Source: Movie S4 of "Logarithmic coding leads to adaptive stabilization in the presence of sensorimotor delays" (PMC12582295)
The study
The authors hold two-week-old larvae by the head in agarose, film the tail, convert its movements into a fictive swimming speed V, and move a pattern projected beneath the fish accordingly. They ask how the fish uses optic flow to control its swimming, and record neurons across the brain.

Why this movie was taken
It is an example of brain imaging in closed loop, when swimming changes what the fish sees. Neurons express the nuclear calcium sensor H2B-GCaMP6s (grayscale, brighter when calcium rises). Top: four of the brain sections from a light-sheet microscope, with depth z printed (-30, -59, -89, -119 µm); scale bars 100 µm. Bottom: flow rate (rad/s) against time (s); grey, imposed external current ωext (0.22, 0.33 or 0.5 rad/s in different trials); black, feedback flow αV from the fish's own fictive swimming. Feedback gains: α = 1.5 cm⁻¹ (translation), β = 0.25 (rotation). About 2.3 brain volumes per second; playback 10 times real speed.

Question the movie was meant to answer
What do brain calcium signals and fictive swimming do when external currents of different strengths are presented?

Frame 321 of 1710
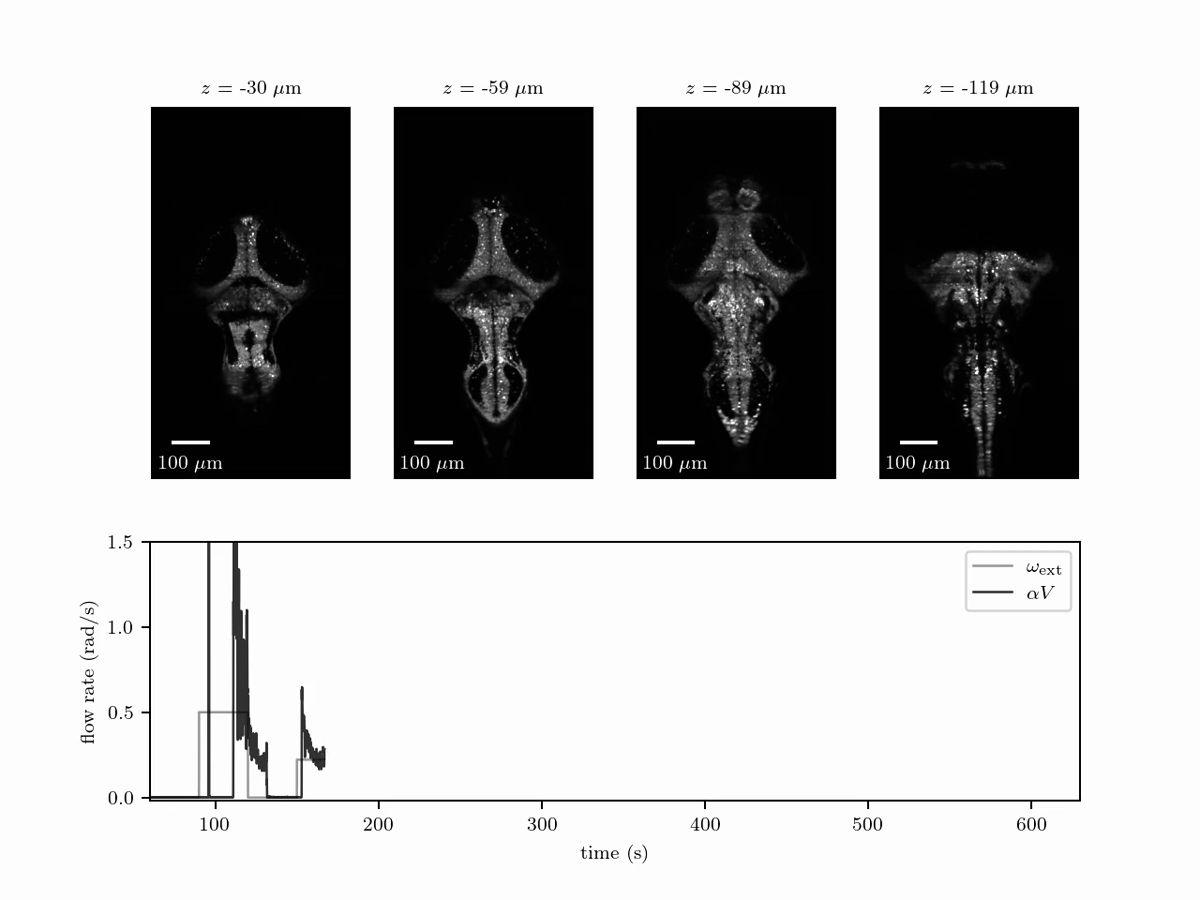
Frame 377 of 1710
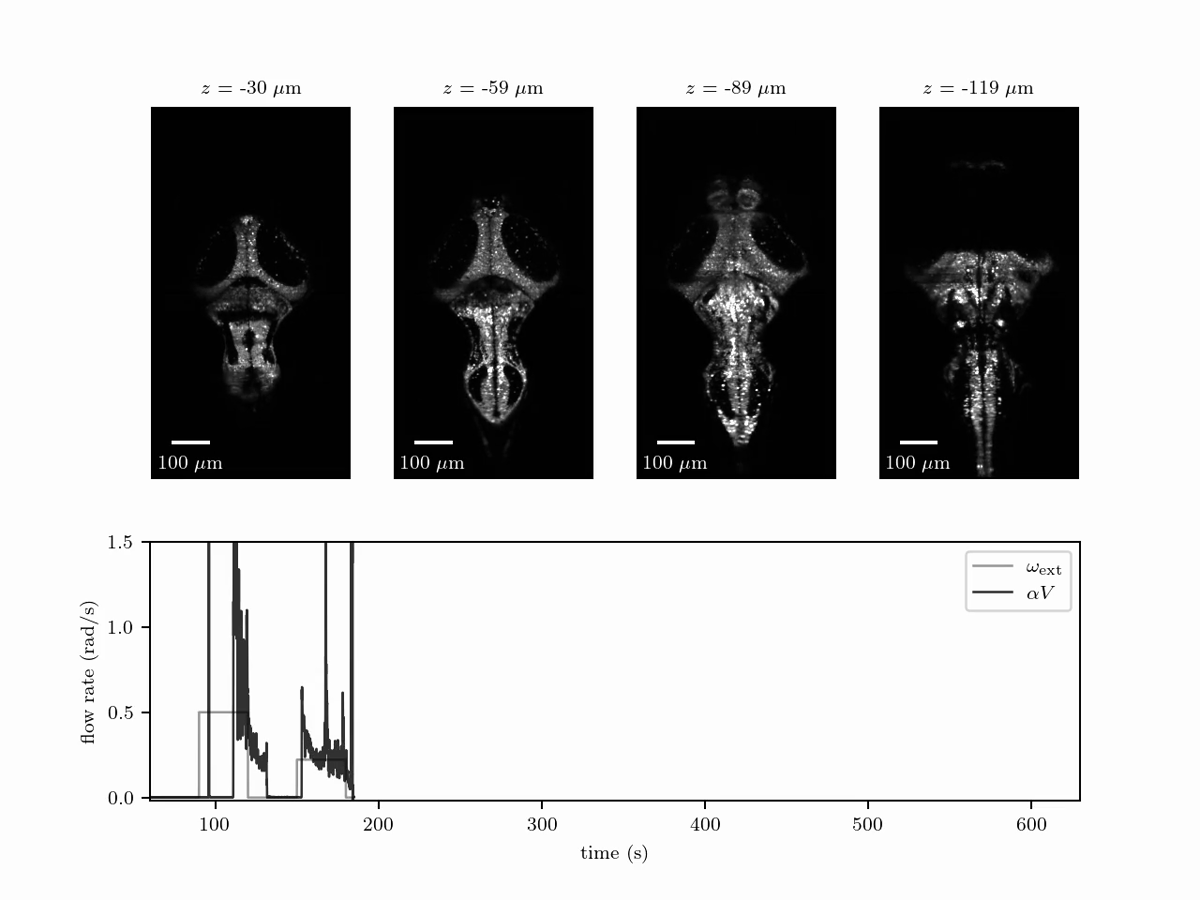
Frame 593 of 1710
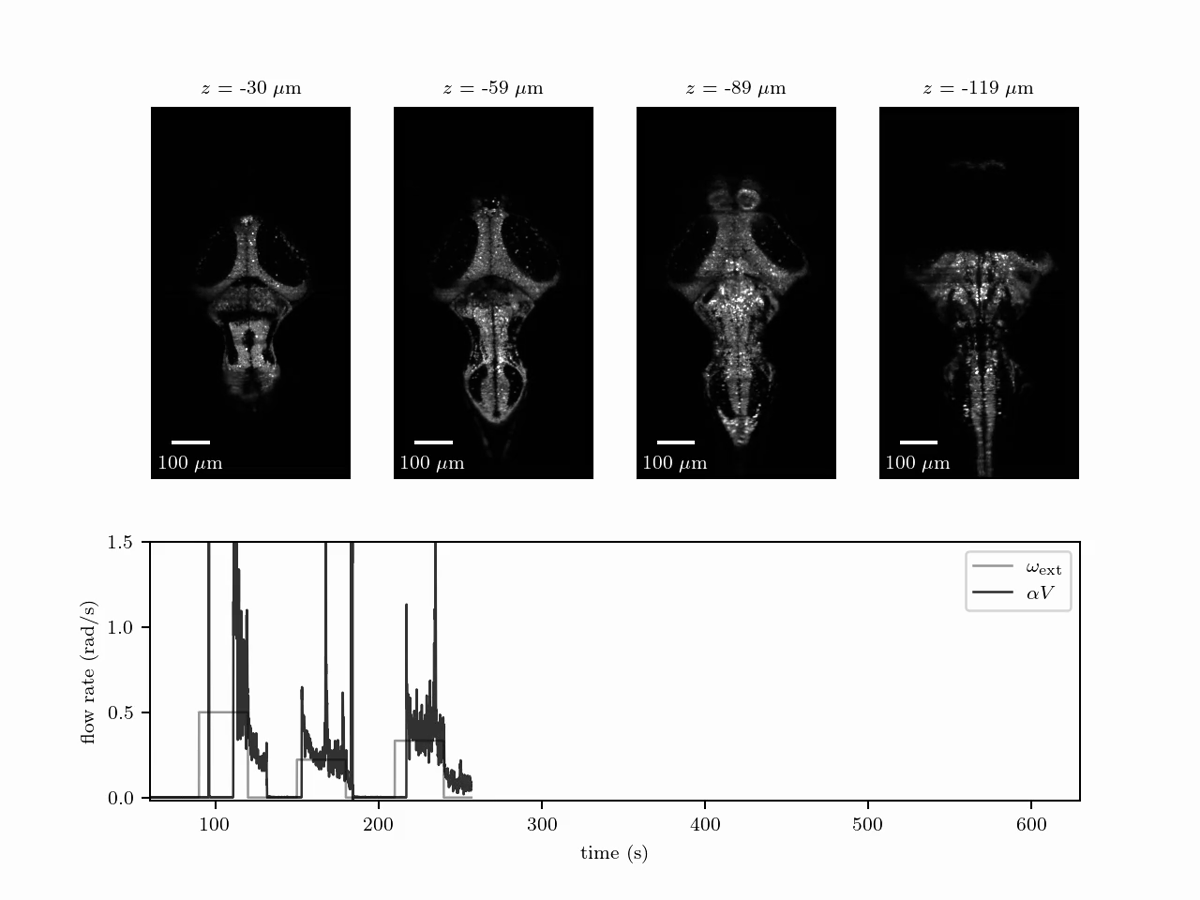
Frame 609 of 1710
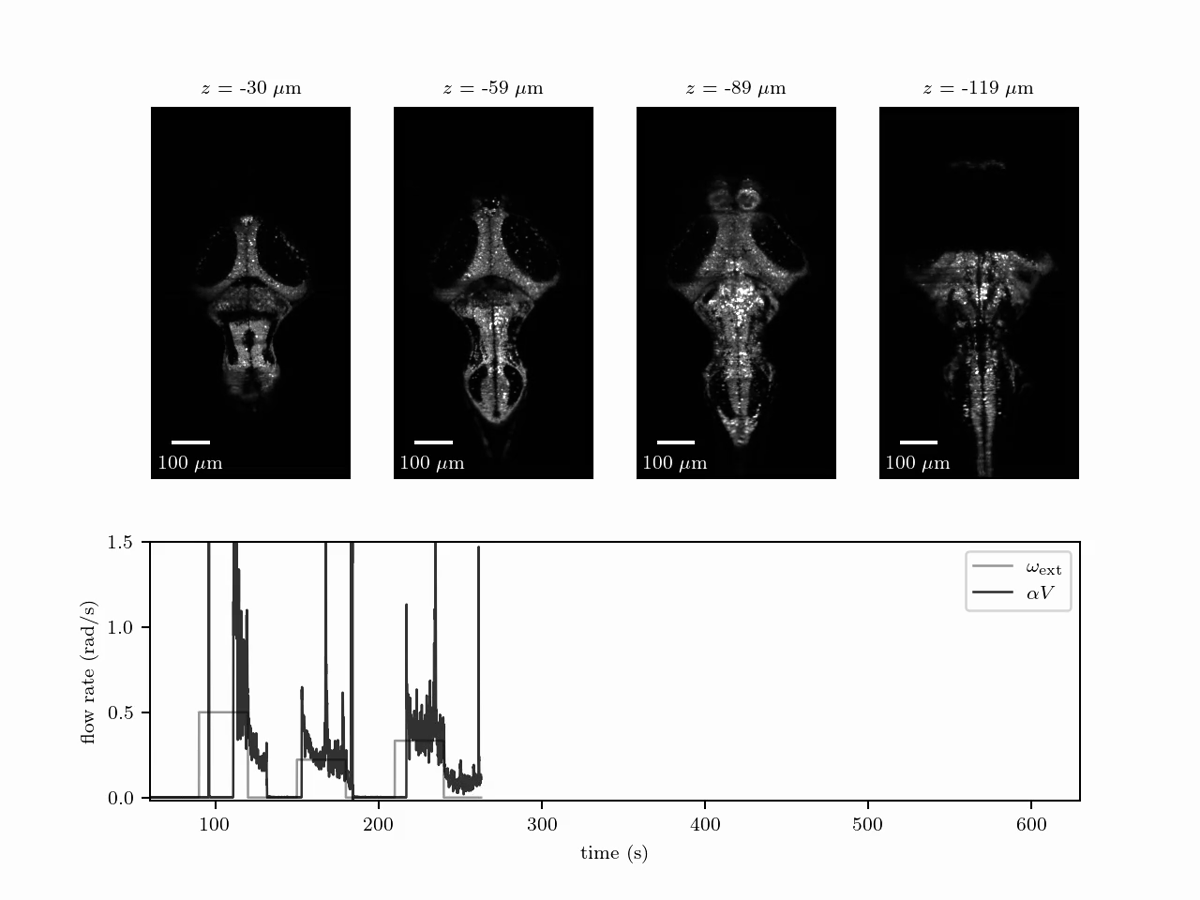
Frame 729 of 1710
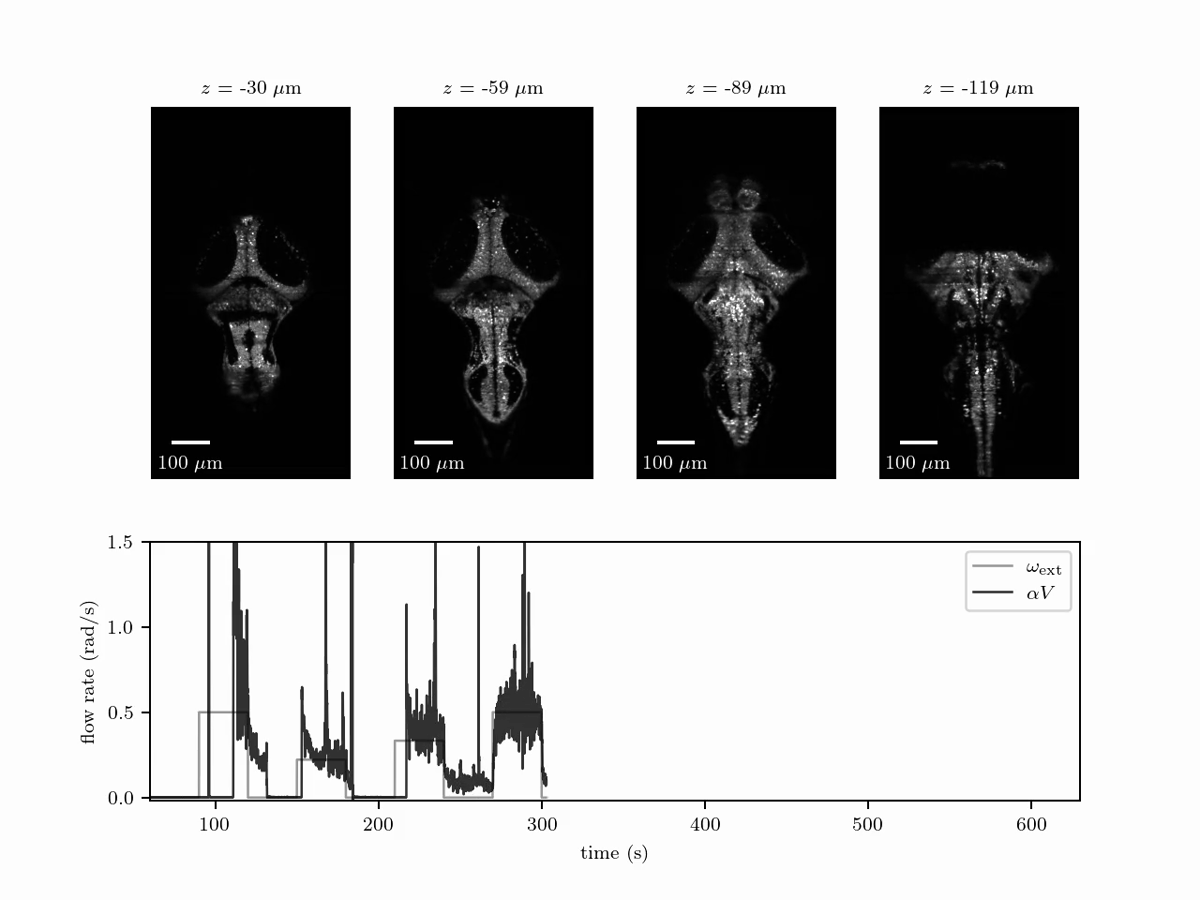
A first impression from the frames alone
A hindbrain population brightens when swimming stops and dims when it restarts, with or without imposed drift. Frames: these cells brighten within a second or a few of αV reaching zero (about 131, 321, 370, 427 and 627 s) and fall when swimming resumes, while the deep caudal columns do the opposite. Several of these stops occur with ωext already at zero, so loss of current is not the trigger. Inference: they report or maintain rest, or release from inhibition during locomotion. In the contact frame late in the long rest (439) the region looks dimmer than soon after a stop, so the signal may mark termination rather than last through rest. That last point is tentative. In a fish that swims continuously, active rest signalling would be an important counterpart to the speed drive.

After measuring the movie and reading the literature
Dorsal hindbrain cells light up between swims
In one head-held miniature fish, a two-sided group of upper hindbrain neurons brightened within about two and a half seconds at all 7 swim stops, stayed partly bright through rest even while the scene drifted, and dimmed with sustained swimming; the paper already maps this group as falling with swimming speed.

What cannot be tested comes first. This is one fish, at about 1 s sampling, with a slow nuclear sensor and no open-loop replay or silencing. Cause and cell type remain unknown.

What is seen is clear. A bilaterally symmetric territory of the dorsal hindbrain, at -30 and -59 µm and reaching -89 µm, brightens at 7 of 7 swim stops, by 20-43%, half complete within 0.3-2.5 s. The median at 329 pseudo-stops within swimming is about 1%. It dims at 7 of 8 starts; one brief bout at 95.5 s barely affects it. Pixels picked before 300 s behave the same way afterwards. Caudal columns do the opposite. Lateral shift, saturation and bleaching do not explain it.

Imposed flow is not the main driver. In the three windows with current but no swimming, the cells stay bright until sustained swimming begins. Net flow predicts little; swim state predicts most. There is a smaller effect against a pure account: when current ends and the fish slows but keeps swimming, the -30 µm group rises in 8 of 9 cases, by 3-10%.

The first reader's tentative 'termination only' idea fails. In the 30 s rest the signal overshoots, then falls, yet keeps more than half its rise; in the 20 s rest it plateaus. Whether these cells cause rest is open. Only 1 of 7 stops has a clear earlier rise, at -30 µm, as the fish slows. Release from swim-related inhibition is the simpler inference. Zebrafish lateral-line efference copy already works this way.

The population is in the source paper. It names 'dorsal medulla' cells anticorrelated with swimming speed; Fig. 6C, Fig. S12I and Movie S5 show the same place. Movie S6 does not separate signs.

The paper calls these cells logarithmically tuned. Selecting cells as the paper does and testing on the other half, 36 of 59 show at least 80% of their dimming already at the slowest swimming, against 7 of 79 speed-increasing cells. But 26 of 59 still fall with speed when V=0 is excluded, and the comparison leans on few swimming periods. A large step with a shallow slope is also what Fig. S12J shows by eye. The movie therefore suggests a mixed, mainly state-like group, and does not overturn the published tuning.

What is left as new is modest: the overshoot, the partial persistence, and the brightness during drift without swimming. A direct test is to compare step and logarithm per cell in the deposited data from all fish, with V=0 left out, and to average on stops.

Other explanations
1. Active stop or rest-drive cells. For: bright through rest; +6% before 1 of 7 stops at -30 µm. Against: pre-stop change is -4.2 to +1.7% in the other 6; brightness declines while the longest rest continues. About 0.2; 1 s sampling cannot exclude it.
2. Lateral-line input silenced by efference copy (a specific form of the best reading). For: known in zebrafish, including afferent output in the medial octavolateralis nucleus; the source lists lateral line ganglia as anticorrelated. Against: broad territory, not registered to that nucleus; a brief bout had little effect. About 0.3 as a major contributor.
3. Visual flow. Self-generated backward flow ends at each stop, so it is confounded there. Against: bright with zero flow and with 0.5 rad/s flow if not swimming. The small rises at current offset could be partly visual. About 0.05 as main cause.
4. Tissue shift. Against: at most 0.15 px; neighbouring groups have opposite signs; at 6 of 9 struggle peaks the -30 µm trace stays within about ±6% of baseline or rises slightly, and the larger falls at 378 and 435.5 s follow a recent stop. Axial motion was not measured. About 0.03.
5. Graded logarithmic speed tuning, as published. For: 26 of 59 cells fall with speed even with V=0 excluded (about 3 expected), 4 rise. A large first step with a shallow slope fits both accounts. About 0.65 as an adequate description.

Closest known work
PMC12582295 (source, opened): same population, place and sign. Left as new: only the time course around stops (overshoot, partial persistence) and brightness during flow without swimming.
PMC6947483 (opened, passages): zebrafish lateral-line efference copy suppresses spontaneous release within about 50 ms of motor spikes, recovers within about 100 ms and reaches medial octavolateralis afferent output; same suppress-and-release logic, narrower system.
PMC7821901 (opened, passages): mouse V2a cells excited at locomotor arrest, some active through stationary periods; defined cell type, individually unreliable.
PMC6134141 (opened, passages): zebrafish hindbrain in the optomotor response; suppressed pixels tied to the stimulus, mostly cerebellar; no rest-active medulla cluster in the passages read.
PMC4801879 (opened, passages): lamprey review; no stop-cell passage found.
PMC4751628 (abstract only): raphe cells inhibited by light.

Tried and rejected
Pure on/off claim: narrowed. Section averages gave 0.94-0.99 of the dimming at the slowest swimming for -30 to -89 µm and 0.81 at -119 µm, but single cells are mixed, and the comparison rests on few periods: 21 of 39 fast frames come from one 30 s block and 19 of 38 slow frames from the next, so the bootstrap intervals in a check are too narrow. 'Dims at every start': narrowed to 7 of 8. Termination-only transient: rejected by the longest rest. Net flow as main predictor: rejected. Lateral drift, saturation, repeats, bleaching: rejected. Preceding swim or rest length: too few stops. Sub-second order: not resolvable. Fluorescence floor: swim level is 60-72 grey values against 1 in the corner, so not a display floor, but a sensor floor cannot be tested. Trace-edge reading failed; time taken as 60 + frame/3 s. One event-statistics script stopped after the three hindbrain regions.

